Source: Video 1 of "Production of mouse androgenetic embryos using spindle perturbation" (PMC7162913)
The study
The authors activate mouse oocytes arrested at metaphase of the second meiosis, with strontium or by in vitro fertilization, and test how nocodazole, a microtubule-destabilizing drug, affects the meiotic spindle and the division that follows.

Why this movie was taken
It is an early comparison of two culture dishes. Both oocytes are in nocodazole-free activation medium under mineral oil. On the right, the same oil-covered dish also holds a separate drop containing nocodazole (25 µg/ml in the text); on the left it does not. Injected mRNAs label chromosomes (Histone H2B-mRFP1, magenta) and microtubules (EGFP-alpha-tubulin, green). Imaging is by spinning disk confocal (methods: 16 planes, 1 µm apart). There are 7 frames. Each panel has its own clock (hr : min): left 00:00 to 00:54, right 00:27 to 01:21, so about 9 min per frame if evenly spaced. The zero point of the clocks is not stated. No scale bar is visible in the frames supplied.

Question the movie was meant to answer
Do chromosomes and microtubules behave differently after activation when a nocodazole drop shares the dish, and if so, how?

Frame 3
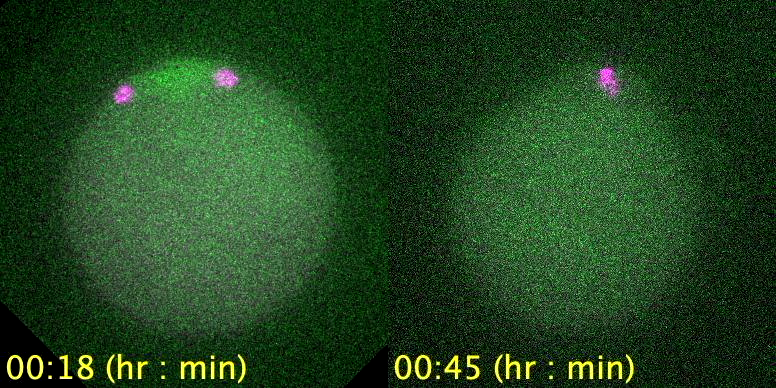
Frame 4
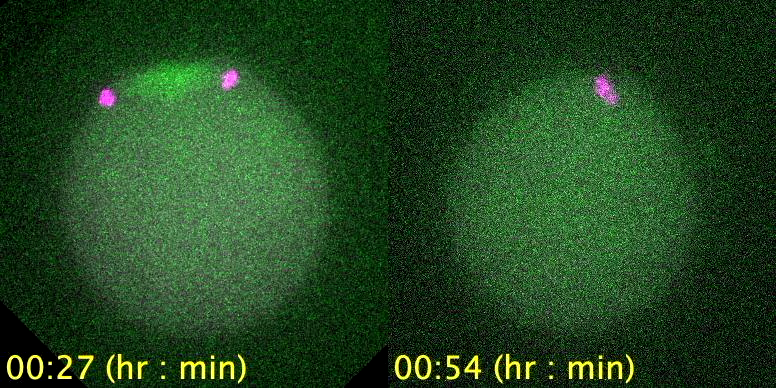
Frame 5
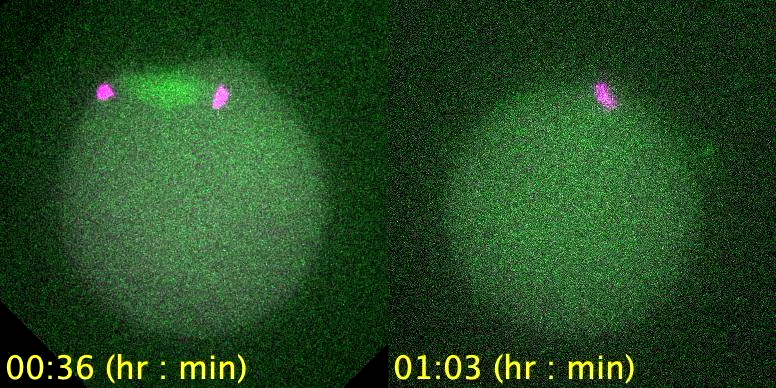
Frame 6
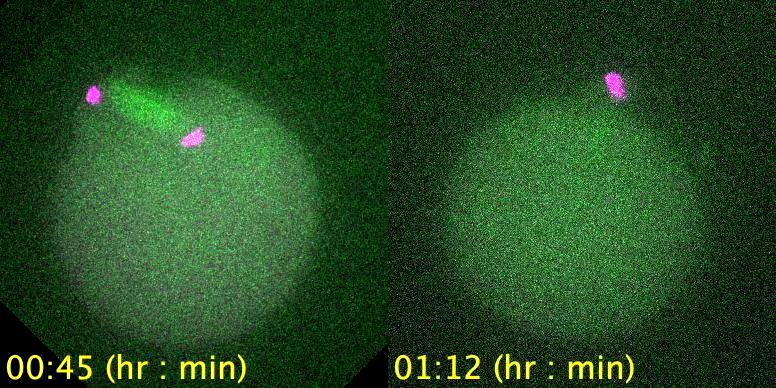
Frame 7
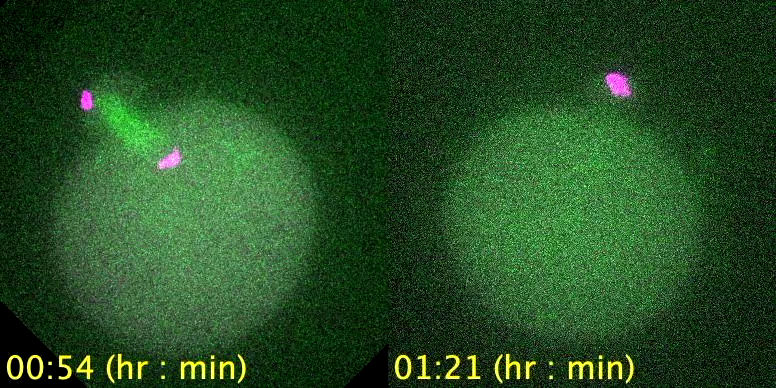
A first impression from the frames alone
An undivided chromosome mass moves out of the egg without a visible spindle, after the cortical dome first collapses. Seen: the dome over the mass flattens (right clock 00:54-01:03), then the whole mass moves outward (01:12) and stands beyond the main cytoplasm (01:21), with no tubulin-rich spindle at any time. Known: chromatin can induce an actin protrusion without microtubules. Inference: a two-step cortical program, relaxation or inward flow followed by renewed protrusion with constriction at its base, runs without a midzone and could discard every chromosome. This bears directly on the movie's question. The collapse before the protrusion is the less expected part.

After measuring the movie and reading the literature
Egg dome flattens before expelling all its chromosomes
In one mouse egg exposed to stray nocodazole, and in one other treated egg, the bulge over the chromosomes sinks for roughly 10-20 minutes before a bud carries all the chromosomes out; the source paper already reports the expulsion but not the sinking.

When a mouse egg is activated, its spindle normally pulls sister chromatids apart and one set leaves in a small polar body. The right-hand egg, sharing its dish with a nocodazole drop, keeps one chromosome mass and ends with all of it outside the main cytoplasm. The source paper is built on this and describes this egg. That part is real but not new.

What is left is the order of shape changes, measured in 2 of 4 nocodazole-exposed eggs. The key tests of its cause (actin, myosin or RhoA markers in the same egg, 3D stacks, unactivated eggs, faster sampling) cannot be run on these movies. One test came out against a special role for the drug: the control egg also loses its dome, from 26 to 8 px, while its spindle rotates.

In the drug-exposed egg the bulge stands 34-37 px above shoulders 65 px away, drops to 22-23 px at 00:54-01:03, and is followed by a knob of 44-51 px. With shoulders 45 px away only frame 4 is clearly low. The mass dips too, but after allowing for the cell's own shift by only about 9 px. Chromosome signal and angle are steady through the dip, which argues against defocus and in-plane rolling; out-of-plane rolling is open.

In Video 6, at a known low dose, height falls from 19-20 to 11-14 px and then rises to 28-37. Anillin is at background until 30 min and appears at 35 min, so flattening comes before or with the ring, in that one egg, whose mass also travels sideways. Video 2 looks flatter over the mass but was not measured; Video 5 cannot be tested.

'No visible spindle' is accurate; 'no spindle' is not. Even the control metaphase spindle barely exceeds cytoplasm here (1.39 against 1.25), and immunostaining shows small spindles at low dose, with PRC1 around the mass. At 1 uM nocodazole, cones form but fail to pinch off, which fits residual microtubules mattering for closure. Closure is not seen in this movie.

The ingredients are published: nocodazole-resistant, chromatin-driven protrusion and inward RhoA contraction against outward Cdc42 attraction, with collapse of one protrusion. In a limited open search I found no report of flattening before whole-mass extrusion, and the source draws the bulge going straight to a protrusion. Verdict: the sequence is seen in two eggs; its cause, generality and independence from microtubules are untested.

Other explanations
1. Dome loss is ordinary anaphase II shape change, not special to missing segregation (about 50%; compatible with the best explanation). For: control left panel apex 135 to 125 px, height 25.7 to 7.9 px by frame 5; published midzone ingression and collapse of one protrusion. Against: there it accompanies a midzone and rotation, absent on the right.
2. The mass and dome rolled out of the plane and back (about 30%). For: a flat rendering; in Video 6 the mass travels from x 71 to 145 px; the main-movie dip is only about 9 px relative to the cell centroid. Against: steady angle and H2B in frames 3-5. Untested in 3D.
3. Calcium-linked contraction flattening the cone (about 10%): untestable at 9-min frames. The fertilization cone is known to flatten and carry male chromatin in (abstract only).
4. Drug effect without activation (about 5%): no unactivated egg is shown. Against: unactivated eggs in nocodazole keep an active Cdc42 cap over the chromosomes.
5. Hidden small spindle (about 80%): immunostaining shows it at 0.08 ug/ml, and the movie lacks sensitivity. This removes the 'without spindle' inference, not the sequence.

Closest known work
Nearest opened paper: PMC7162913 (source; read in full): same egg, same extrusion, neck ring; left as new is only the flattening before the bud, in two eggs.
PMC8448345 (passages opened): after anaphase II onset, inward RhoA contraction and outward Cdc42 attraction; one protrusion later collapses; low nocodazole can detach a cluster, which returns to the cortex. Same ingredients; differs in having segregated chromatids and collapse over the retained set.
PMC2746308 (passages opened): in 1 uM nocodazole, activated eggs form chromosome-induced cones that fail to pinch off; no flatten-then-bud in the passages read.
PMC3179692 (passages opened): cap protrusion survives nocodazole, needs calcium and myosin II; no prior collapse in the passages read.
PMC3690527 (passages opened): Cdc42 caps over chromosome clusters in nocodazole; Cdc42 needed for protrusion.
PMC7864974 (abstract only): flattening fertilization cone moves male chromatin inward.
PMC3953396 (abstract only): demecolcine makes a chromosome-bearing protrusion in pig oocytes.

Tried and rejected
- Circle fitting for motion: centres wander up to 19 px, so the mass dip from 1.09 to 0.92 of the radius is an overestimate; the segmented centroid gives about 9 px.
- +/-45 px shoulders in the main movie: frame 5 does not differ from frame 1 (14.1 against 14.4), so the flattening rests on the apex and +/-65 px measures. A single-threshold version agrees: +/-65 px type shoulders (60 px) give 35, 37, 43, 26, 25, 52, 59.
- Video 6 at +/-30 px: 9.6, 13.3, 13.0, 9.0, 6.7, 6.6, 6.7, 10.2; same direction but smaller, and frame 1 has SD 5.5.
- Red-to-green bleed-through: on-mass green 0.72-0.80 in frames 2-5, near the surrounding ring (0.64-0.69); no strong bleed.
- Tubulin focus on the mass in frames 6-7 (about 0.6 against 0.35-0.39): cytoplasm in a small bud explains it equally; not claimed as a spindle.
- Video 5 outline and control Videos 3, 4: too faint or cropped to measure. The Video 5 mass dips about 10 px in y at 45 min, uncorrected for cell movement.
- Two searches for dome flattening at activation found nothing direct; limited to open titles and abstracts.

